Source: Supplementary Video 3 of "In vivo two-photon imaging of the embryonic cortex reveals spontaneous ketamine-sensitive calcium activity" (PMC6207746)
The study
The authors use two-photon microscopy to film calcium signals and cell motility in the cortex of living E14-15 mouse embryos still connected to the anaesthetised mother by the umbilical cord, and test how anaesthetics given to the mother or embryo affect them.

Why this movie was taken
It is the post-injection recording of a ketamine test; Supplementary Video 2 is the baseline and Video 4 a saline vehicle recording. The embryo is E15, the mother is under isoflurane, and 1 µl ketamine (50 mg/ml; an NMDA receptor blocker) was injected into the embryo's brain ventricle. Single greyscale panel: Fluo-4AM, a calcium dye injected intraventricularly, brighter when calcium rises. Single focal plane, acquired at about 1.2 frames per second, played at 50 fps; many file frames are repeats. Frames with strong motion were generally removed and stacks filtered and registered, so elapsed time is uncertain. Stated field 512×512 µm (also the pixel size of the image). The embryo's genotype is not stated; no clock or labels are given.

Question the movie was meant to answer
What does the calcium signal of the dye-loaded cells do after ketamine is injected?

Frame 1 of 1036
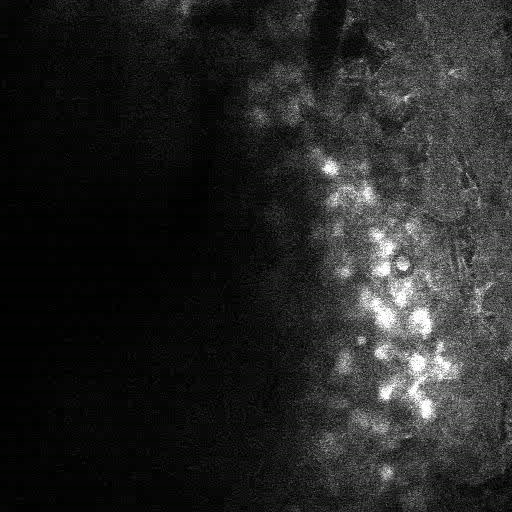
This is the living cortex of an E15 mouse embryo, still supplied with oxygen by its mother's placenta. At this age newborn neurons migrate along radial glia toward the cortical plate. In embryos loaded through the ventricle in the same way, most Fluo-4 cells were Tuj1-positive neurons of the forming cortical plate, lying above the Sox2-positive progenitors (PMC4701926), so the bright cells here are probably young neurons too. Calcium can enter such neurons through NMDA receptors, which drive radial migration, and depolarising GABA can also raise it (PMC4311642). Progenitors pass calcium waves through connexin channels instead. Ketamine plugs the open NMDA receptor pore, so the test is how much of the activity depends on that route, on top of the mother's isoflurane.

Ketamine has already been given. A loose band of rounded cell bodies, many touching in clusters, holds strong Fluo-4 signal, while neighbouring cells are dim. This one moment cannot separate high calcium from heavier dye loading, and persistently bright cells could also be stressed. Toward the brighter-background side, a branched profile may be a microglial or meningeal cell, and the dark elongated gap near the band's upper end is probably a dye-free vessel. The dye itself does not mark cell type, so only changes over time will reveal activity.

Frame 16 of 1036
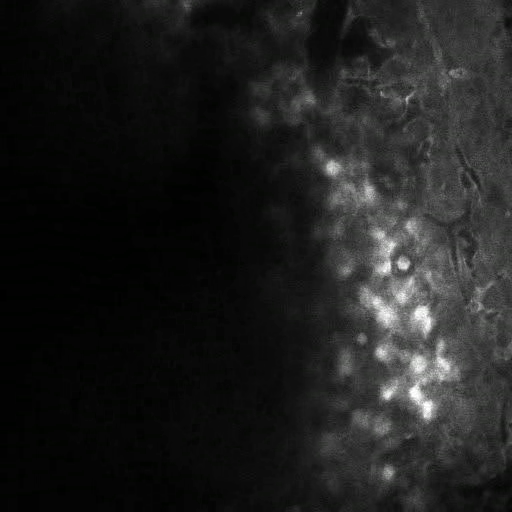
The dye-loaded cells hold a steady calcium signal over this short stretch: the same clusters stay bright, their dim neighbours stay dim, and no cell flashes or passes a rise to the next. The slight fading affects cells and surrounding tissue together, and noise falls with it, so filtering or bleaching explains it better than cells clearing calcium. Ketamine may be keeping NMDA receptors shut, but silence here is weak evidence. In other work, spontaneous rises in embryonic cortex are sparse and can last many seconds, and this sample is probably only seconds long.

The cells also keep their places, as expected when migration covers only micrometres per hour. One round bright cell sits persistently inside a dye-poor rim, perhaps a rounded or detaching cell. Beside the band, thin dark branching channels now stand out, probably dye-free capillaries. The branched bright profile nearby lies close to them, which makes a vessel-associated cell plausible alongside microglia.

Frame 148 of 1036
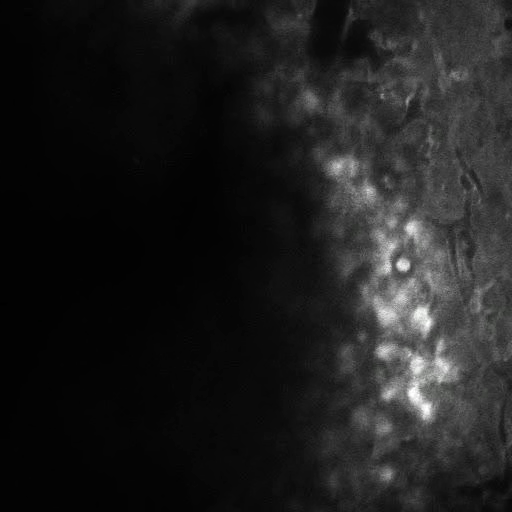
The cortex is already rocking through the focal plane, so the dye-loaded cells brighten and dim in step with their vessels rather than with each other's signals. Early on, the round cell inside the dye-poor rim loses about a quarter of its signal while a long, dark, probably capillary, channel opens beside the band. It then recovers as the channel closes, and smaller dips follow, the last at the end. A calcium fall would not redraw a vessel. The cell above the rimmed one brightens in the same steps, from barely distinct to one of the brightest in the band.

Beneath the rocking lies a slow drift. Dim cells on the outer side of the band fade to about half their brightness, and one bright spot higher up broadens into a pair. Both changes are gradual and lack the rise and decay of a transient, so a creeping change of depth explains them better than calcium clearance. Soft cortex could settle or swell this way after an injection.

No cell flashes and no wave spreads. In the baseline recording of this test, made before ketamine under the same isoflurane, single cells rise and fall within about 10 to 25 file frames. Nothing comparable appears in this band.

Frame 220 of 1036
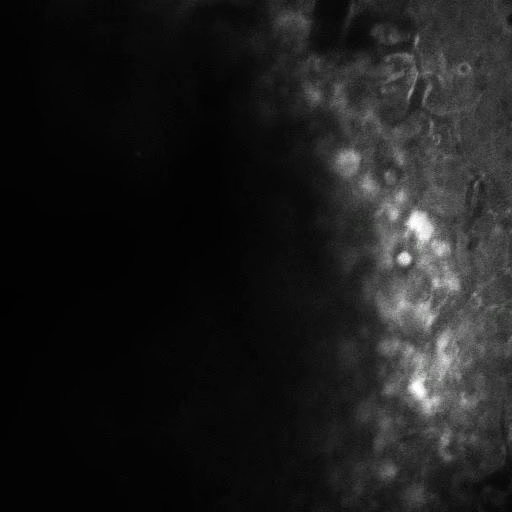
The cortex keeps rocking, and the Fluo-4 pattern goes with it. Twice in the first part of the interval the cell above the rimmed one fades and recovers by a sizeable amount, while a large round lower cell does the opposite and the branched vessels change outline. Late on comes the largest shift so far: the cell above the rimmed one becomes larger and brighter, cells beside it emerge, the lower clusters dim, and dye-free capillaries lose or change their outlines in the same step. A calcium wave could brighten some cells, but would not erase vessel segments or fade neighbours in step. Uterine contraction, embryo movement or swelling after the injection could displace soft cortex this way.

The round cell keeps its strong signal and dark rim through the shift, so heavy dye loading or sustained calcium overload fits better than a brief transient. The branched profile now shows thin bright lines flanking a dark slit, which favours vessel wall or perivascular cells over microglia. No convincing transient appears, although small ones could be hidden in the movement.

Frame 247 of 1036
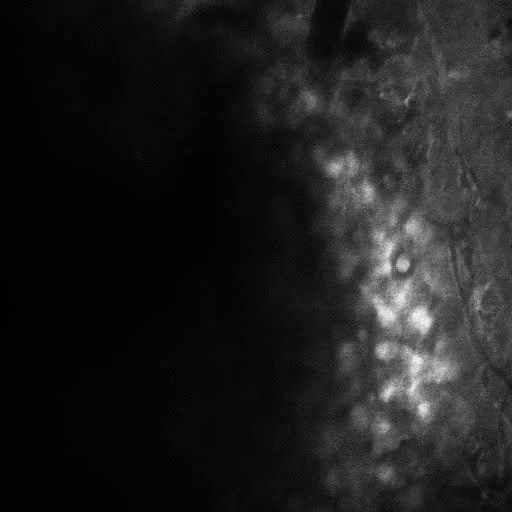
The cortex keeps moving through the focal plane, first gradually and then faster near the end, so most of the changing Fluo-4 signal probably comes from different cells entering view rather than calcium switching on. The bright cell above the rimmed one fades as cells below it emerge and brighten. The branched vessel-like profile also fades, while a long, dark, branching channel, probably another capillary, comes into view alongside the band. The rounded cell higher up becomes two adjacent profiles, but a cell division would normally take much longer, and a second cell coming into focus explains this better.

The rimmed cell stays bright until late, then dims as its dark rim widens. Because this coincides with the largest tissue shift, it is probably being cut off-centre rather than clearing calcium. No wave passes between cells, but the sampled population has changed too much to tell whether ketamine is suppressing activity.

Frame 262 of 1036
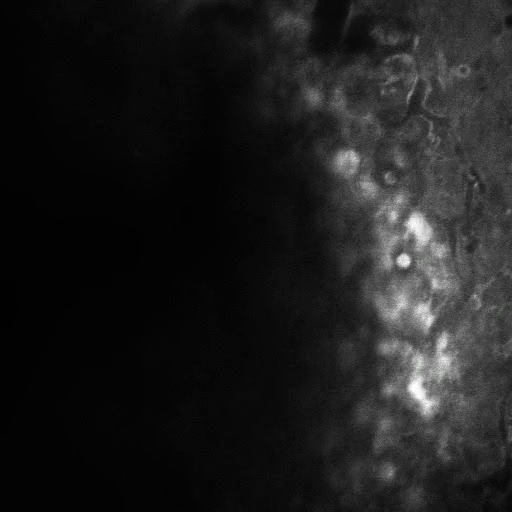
The cortex appears to slide back toward a plane sampled earlier, so the Fluo-4 changes run largely in reverse. The paired profile high in the band merges into a single rounded cell, which further weakens cell division as an explanation. The cell above the rimmed one regains its size and brightness, and bright-walled dark branches reappear near the upper capillaries as the long channel beside the band loses its outline. Most of the change comes midway, then slows. A reversible displacement, perhaps from the embryo or uterus relaxing, explains this better than progressive swelling.

The rimmed cell brightens again, supporting the view that its dimming was an off-centre cut rather than calcium clearance. A second, dimmer cell with a dark rim emerges higher up, so such cells are not unique; they may be rounded, stressed cells. The lower cluster's brightest cell intensifies while adjacent ones fade, without any spreading wave. Local calcium rises remain possible, but ketamine's effect is still unresolved.

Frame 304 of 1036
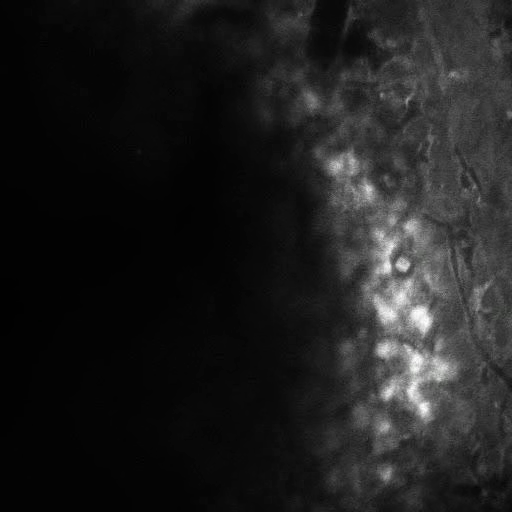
The cortex holds nearly still at first, then slips back toward the plane sampled before the last reversal: slowly at first, with most of the shift at the end. The same set of changes returns together. The rounded cell high in the band again becomes a pair, the cell above the rimmed one fades, cells below it sharpen and brighten, and the long dark, probably capillary, channel reappears as the upper vessel walls lose their outline. The rimmed cell dims again too.

This repeat makes depth a better explanation than calcium for these brightness changes, and a pair that merges and reappears cannot be a division. The tissue is probably being rocked by a recurrent force, such as uterine contraction, embryo movement or maternal breathing sampled slowly. The cells look almost the same as when this plane was last sampled, so their calcium or dye load is fairly steady. That fits ketamine suppression, heavy dye loading or naturally sparse activity. Isoflurane alone fits less well, because the baseline recording made under it shows cells rising and falling. No spreading wave appears.

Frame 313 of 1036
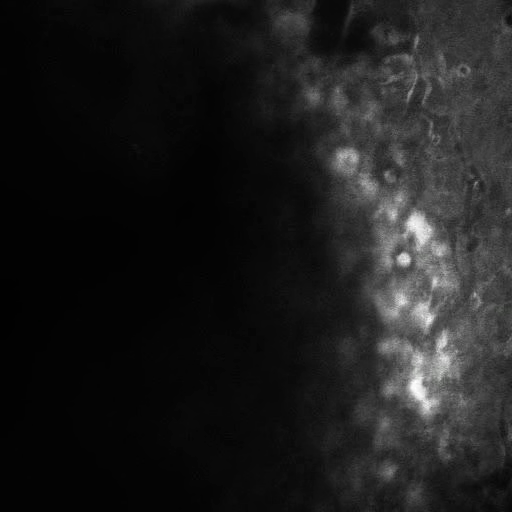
The cortex rocks back again to the plane with the bright-walled vessels, so the Fluo-4 changes still look like sampling depth rather than signalling. Most of the shift comes early to midway, then it settles. The cell above the rimmed one enlarges and brightens as before, while many cells below fade and the long dark channel loses its outline. Vessel walls sharpen across the upper tissue, and a small ring with a dark centre appears among them, probably a capillary cut crosswise. Dye in endothelial or perivascular cells would explain such walls.

The pair higher in the band again becomes one rounded profile, now with a dimmer centre. At the stated scale it is nearly 30 µm wide, large for one embryonic neural cell, so my earlier "single rounded cell" may be a small cluster or a swollen cell.

The same bright cells return with their plane, suggesting fairly steady calcium or dye loading, but brief transients could be missed. No wave spreads, and ketamine's effect remains unresolved.

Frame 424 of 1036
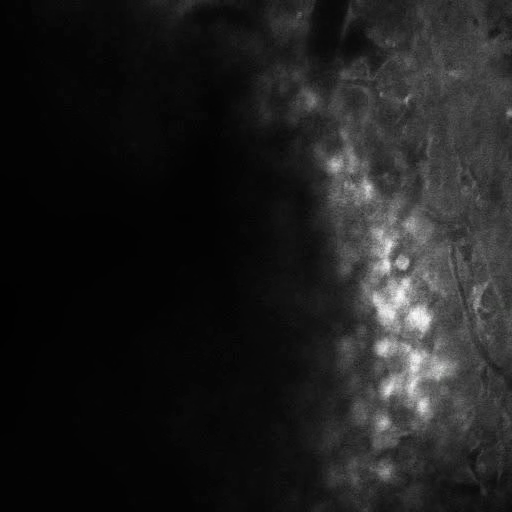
The dye-loaded cells change only with depth here, because the cortex makes a nearly full excursion midway and another at the end. After a quiet start, the cell above the rimmed one fades, the large round lower cell stands out, the long, probably capillary, channel opens beside the band, and the rimmed cell dims. All of this then reverses, with smaller swings to follow. Vessels and cells leaving and returning together again suit a push on elastic tissue. In the quieter stretches on either side, the rimmed cell, the rounded profile higher up and the lower clusters hold their relative brightness, with no flash or spreading wave.

Late on, the cortex first reaches the bright-walled plane and then slips abruptly to the plane with the long channel. Lower cells separate into distinct bright bodies, and the rounded profile becomes separate patches again. The rimmed cell dims as its rim becomes faint, consistent with cutting near its edge.

Beside the channel, a branched bright profile with a dark opening enlarges. It may be a capillary junction or a perivascular cell, and microglia remain possible there.

The lack of independent rises would fit ketamine suppression, although brief or weak ones could be missed and heavy dye loading could look the same.

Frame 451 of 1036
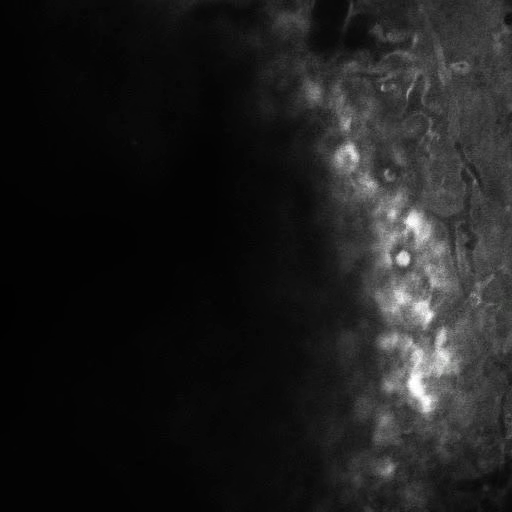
The cortex glides back toward the plane with the bright-walled vessels, this time gradually rather than in one slip, so depth still explains most of the Fluo-4 change. The rimmed cell brightens early and then holds, while the cell above it keeps enlarging to the end. This staggered order suits cells lying at slightly different depths better than a signal passing between them. The long channel fades in its lower part, and its branched neighbour thins to a small star-shaped junction.

The patches higher in the band close into a ring with a dim centre, roughly 25 µm across. Since Fluo-4 usually fills the nucleus too, a cell cluster around a gap, or a swollen, vacuolated cell, seems likelier than one healthy neuron. The second dark-rimmed cell returns nearby as a crescent.

A curved chain of lower cells brightens early and stays bright as its neighbours dim. A slow local calcium rise is possible there, but similar brightening accompanied an earlier return, so it does not reveal what ketamine is doing.

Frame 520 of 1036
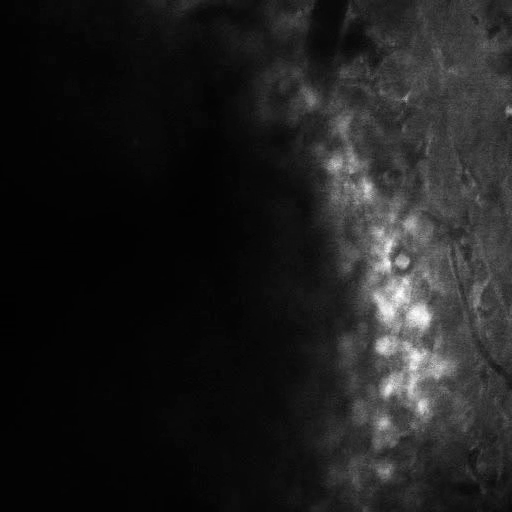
One elongated cell along an upper vessel wall brightens here in a way that depth does not explain, while the band itself stays without transients. The cell climbs over about 40 file frames to roughly 40% above its level at the same depth earlier in the interval, while the small vessel ring beside it keeps its brightness. A slow calcium rise in an endothelial cell or pericyte is the likeliest reading; slight local displacement is possible. Pericyte rises in adult slices use internal stores and Orai channels (PMC10164186), a route ketamine would not directly block.

The band's cells follow the tissue. The cell above the rimmed one shrinks and regrows by nearly half its usual swing while the bright cell well below does the opposite, which suits rocking in depth.

The cortex then slips abruptly to the plane with the long, probably capillary, channel, which also hides the vessel-wall cell. The ring higher in the band opens into patches, the second dark-rimmed cell fades to a faint outline, and a large round lower cell becomes distinct. The curved chain breaks up in the same step, which weakens my earlier suggestion of a slow local calcium rise there. The rimmed cell dims without obviously shrinking, so partial defocus is likelier than a cut near its edge.

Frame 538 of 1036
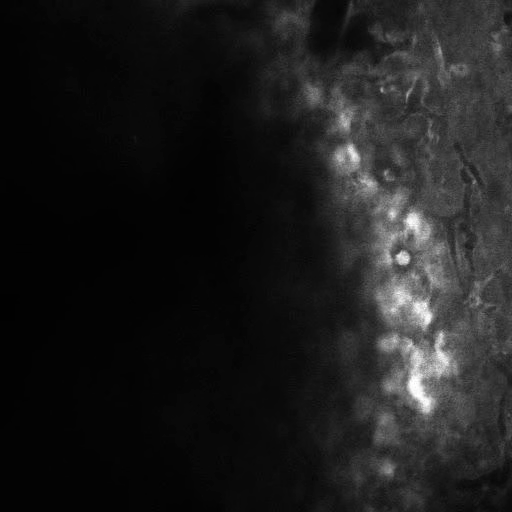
The cortex rocks back to the plane with the bright-walled vessels, after a brief hold: most of the shift happens in one quick slip, then the tissue settles. The lower part of the long, probably capillary, channel vanishes as its branched neighbour shrinks to a star-shaped junction, and short dark vessel segments return higher up. Such joint changes in vessels and cells again point to depth rather than calcium.

The elongated vessel-wall cell comes back into view still brighter than before its rise, though past its peak, so its rise outlasted the slip. That supports a slow calcium event in that one cell.

The rimmed cell brightens with the slip, and its edge and dark rim sharpen. This supports the earlier view that it had been partly defocused and weakens the case for a real calcium fall. The second dark-rimmed cell and the ring higher in the band return too.

The curved chain reforms as a nearly continuous bright strand about 50 µm long, so it is probably a fixed row of touching, heavily loaded cells, or an elongated cell, rather than a local transient. No wave spreads. The repeatable brightness fits low activity under ketamine or steady dye loading; isoflurane alone is less likely, since cells rise and fall under it in the baseline recording.

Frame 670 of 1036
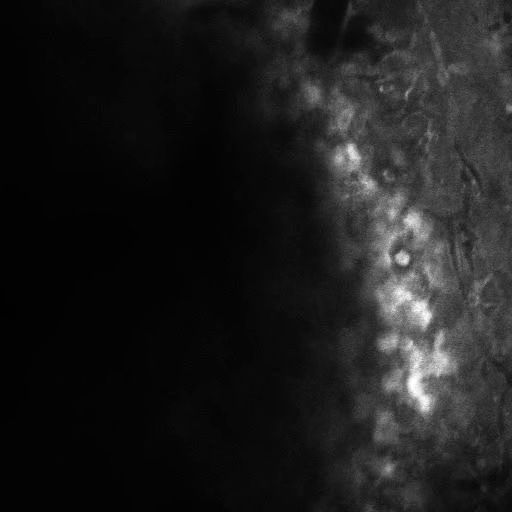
The cortex rocks repeatedly to either side of the plane it settled into, and the band's cells keep their calcium pattern through it. The cell above the rimmed one fades and recovers about four times before ending at an intermediate size. When it is smallest, the lower part of the long, probably capillary, channel reappears; when it is largest, that part is lost. Swings in both directions within one interval suit a recurrent push, perhaps breathing or uterine tone, better than drift or swelling.

Early in the interval the elongated vessel-wall cell loses its extra brightness and settles near its earlier level, so its rise was slow but transient. It is the only cell that departs from the rocking.

The rimmed cell stays bright throughout, with modest dips, and the curved chain persists, supporting a fixed row of heavily loaded cells. A sustained high-calcium state, or dye trapped in stressed cells, remains possible for both.

No cell in the band flashes independently and no wave spreads. Frequent, large transients are therefore unlikely in the visible band cells, but weak ones could be missed. In the baseline recording, under the same isoflurane, about ten cells show local rises, and after saline they are far more numerous, though those fields and planes differ. The quiet band is what NMDA receptor block would predict.

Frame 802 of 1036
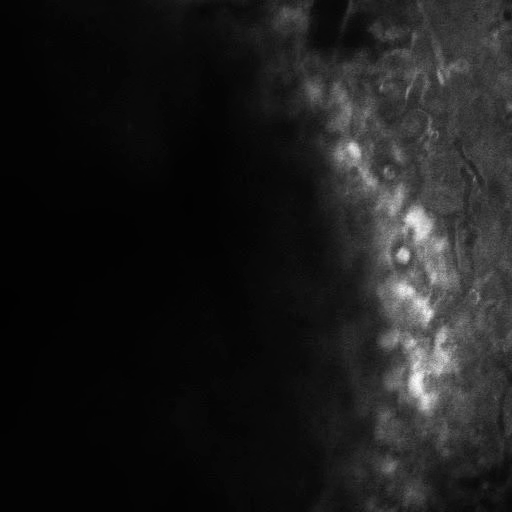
The cortex makes several excursions through the focal plane, one of them as deep as any so far, and the Fluo-4 pattern leaves and returns with each. In the first, the cell above the rimmed one fades, a large round lower cell stands out and the long, probably capillary, channel appears, then all of it reverses. Soon after comes the deepest, with the rimmed cell dimming too and the upper vessel walls blurring before the rimmed cell regains its brightness inside a sharp rim. Recovery this complete suits tissue springing back after a push, and again argues against a calcium fall in that cell.

The tissue then lingers at intermediate depth, reaches the bright-walled vessels, and makes smaller swings back and forth. The cell above the rimmed one ends larger and brighter, while the vessel's branched neighbour shrinks to a small ring. Higher in the band, the ring-like profile now shows one compact bright body beside dimmer ones, which favours a cell cluster over a swollen, vacuolated cell.

No cell flashes independently and no wave spreads. This remains compatible with NMDA receptor block, without proving it.

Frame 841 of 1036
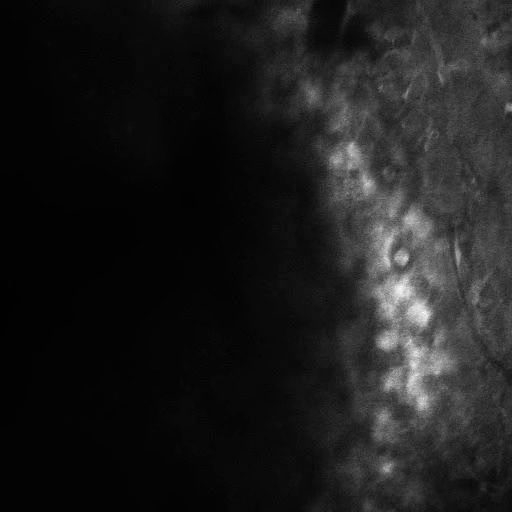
A spindle-shaped cell lying along the capillary beside the band produces the clearest calcium-like event of the recording. A faint pale line already marks its place. Over about 16 file frames it brightens in place to nearly 70% above its local starting level, its bright core about 20 µm long and its tapered outline about 40 µm. It holds briefly, and begins to fade before the tissue moves again. Depth does not explain this: the cortex has passed through the same planes many times without the spindle lighting up. Its position, shape and time course fit a transient in an endothelial cell or pericyte. Pericyte rises in adult slices use internal stores and Orai channels (PMC10164186), which ketamine would not directly block. Cells near vessels show similar rises in the baseline recording. A dye-loaded blood or immune cell lodging in the vessel is less likely, given the outline already there and the gradual rise.

The cortex then slips abruptly to the long-channel plane: the rimmed cell dims, the curved chain loses contrast and the large round lower cell stands out. The spindle loses much of its remaining extra brightness with the slip, so motion and calcium clearance overlap there. The band's cells show no independent flash or spreading wave.

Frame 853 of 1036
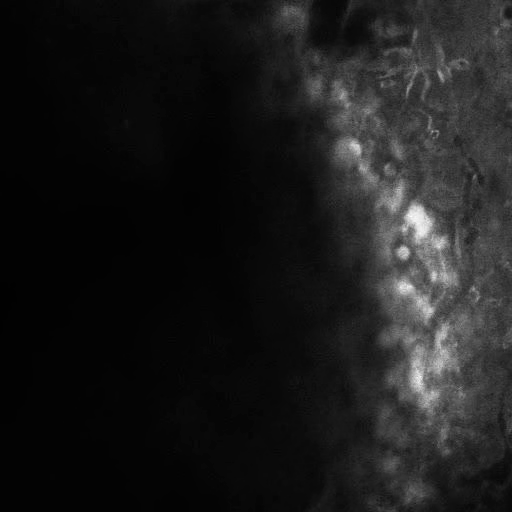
The spindle cell beside the capillary finishes most of its decline here, thinning to a faint streak. It never lit up on earlier visits to either plane, so a calcium transient now decaying explains it better than a vessel wall at a particular depth, although movement contributed to the steepest drop just before this interval.

Around it, the cortex rocks back toward the plane with the bright-walled vessels: it holds almost still at first, shifts quickly midway, then eases further in the same direction. The cell above the rimmed one enlarges and brightens, the large round lower cell merges into the re-formed curved chain, and the patches higher in the band become one rounded profile again. With the lower capillary channel disappearing too, depth still explains these Fluo-4 changes better than signalling.

Fine, roughly parallel strands emerge between the rimmed cell and the capillary, probably cell processes or elongated cells, but without a marker they cannot be assigned to radial glia or migrating neurons. The rimmed cell stays bright and no wave spreads, so the band still shows no clear activity under ketamine.

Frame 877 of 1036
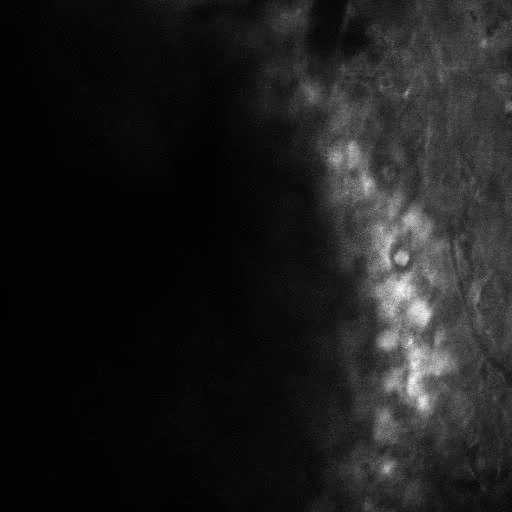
The dye-loaded cells keep a steady Fluo-4 pattern for most of this interval, with the cell above the rimmed one shrinking slightly. Meanwhile the spindle cell beside the capillary sinks the rest of the way to its earlier level with the tissue still near the same plane, which supports a calcium transient that has now ended.

Then the cortex slips abruptly to the long-channel plane. The cell above the rimmed one fades, the curved chain breaks into separate rounded bodies including the large lower cell, the rounded profile higher up splits into a pair, and the bright-walled upper vessels largely disappear. As before, vessels and cells change together, so tissue displacement explains this better than calcium. Along the reappearing capillary only thin pale lines are visible where the spindle had been bright in this plane.

The rimmed cell dims modestly, but this time its dark rim stays distinct and looks wider, with brighter tissue on its outer side. This suits a rounded cell sitting in a dye-poor space and cut off-centre, perhaps one detaching or dying. My defocus explanation from earlier slips fits less well here.

No wave or independent flash appears in the band.

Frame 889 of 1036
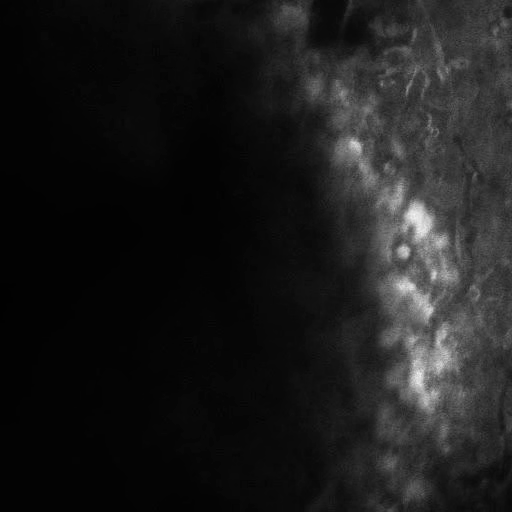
The cortex glides back toward the plane with the bright-walled vessels after a brief hold, this time in graded steps rather than one slip, so tissue depth again accounts for most of the Fluo-4 change. The cell above the rimmed one brightens and enlarges step by step, while the large round lower cell flattens into the curved chain and the pair higher in the band becomes one rounded profile. As the lower capillary channel disappears, its branched neighbour shrinks to a ring about 10 µm across, and looped and forked walls emerge in the upper tissue. That fits a capillary network cut at several angles.

Small bright bodies emerge between the rimmed cell and the capillary, in step with the vessels, so they are probably cells entering view rather than switching on calcium.

The rimmed cell does not brighten on this return and looks slightly smaller at the end, so its brightness does not track these shifts as consistently as I suggested. A different depth reached this time is likelier than falling calcium. No wave or independent flash appears, leaving ketamine's effect unresolved.

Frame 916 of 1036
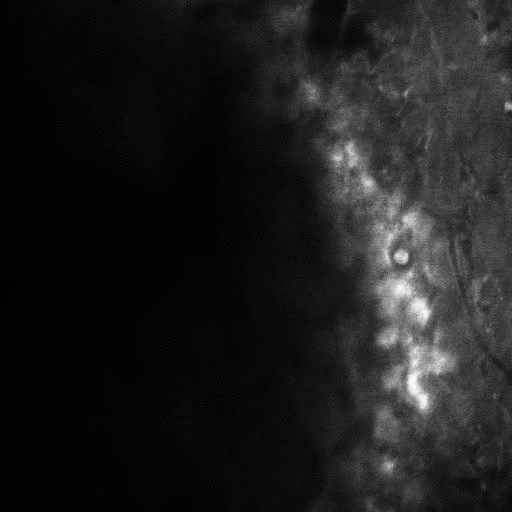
The dye-loaded cells keep their calcium pattern for most of this interval. Then the cortex shifts to the long-channel plane in two quick steps. The cell above the rimmed one fades through an intermediate state, the rounded profile higher up breaks into patches, and the curved chain separates into distinct bodies. The bright-walled upper vessels blur while the dark, probably capillary, channel opens, now traceable for well over 100 µm. Vessels and cells changing together again points to depth.

The rimmed cell stays bright and sharply round this time, although its dye-poor space widens above it and a bright crescent borders the outer side. My off-centre-cut explanation for its dimming at frame 877 therefore fits less well; it may be a loose or dying cell sitting at one end of a cavity, with the depth reached differing slightly each time.

A small bright body also appears at the field's edge beside the upper vessels. It has appeared there on earlier visits to this plane too, so it is a structure at that depth rather than a calcium rise. No wave spreads.

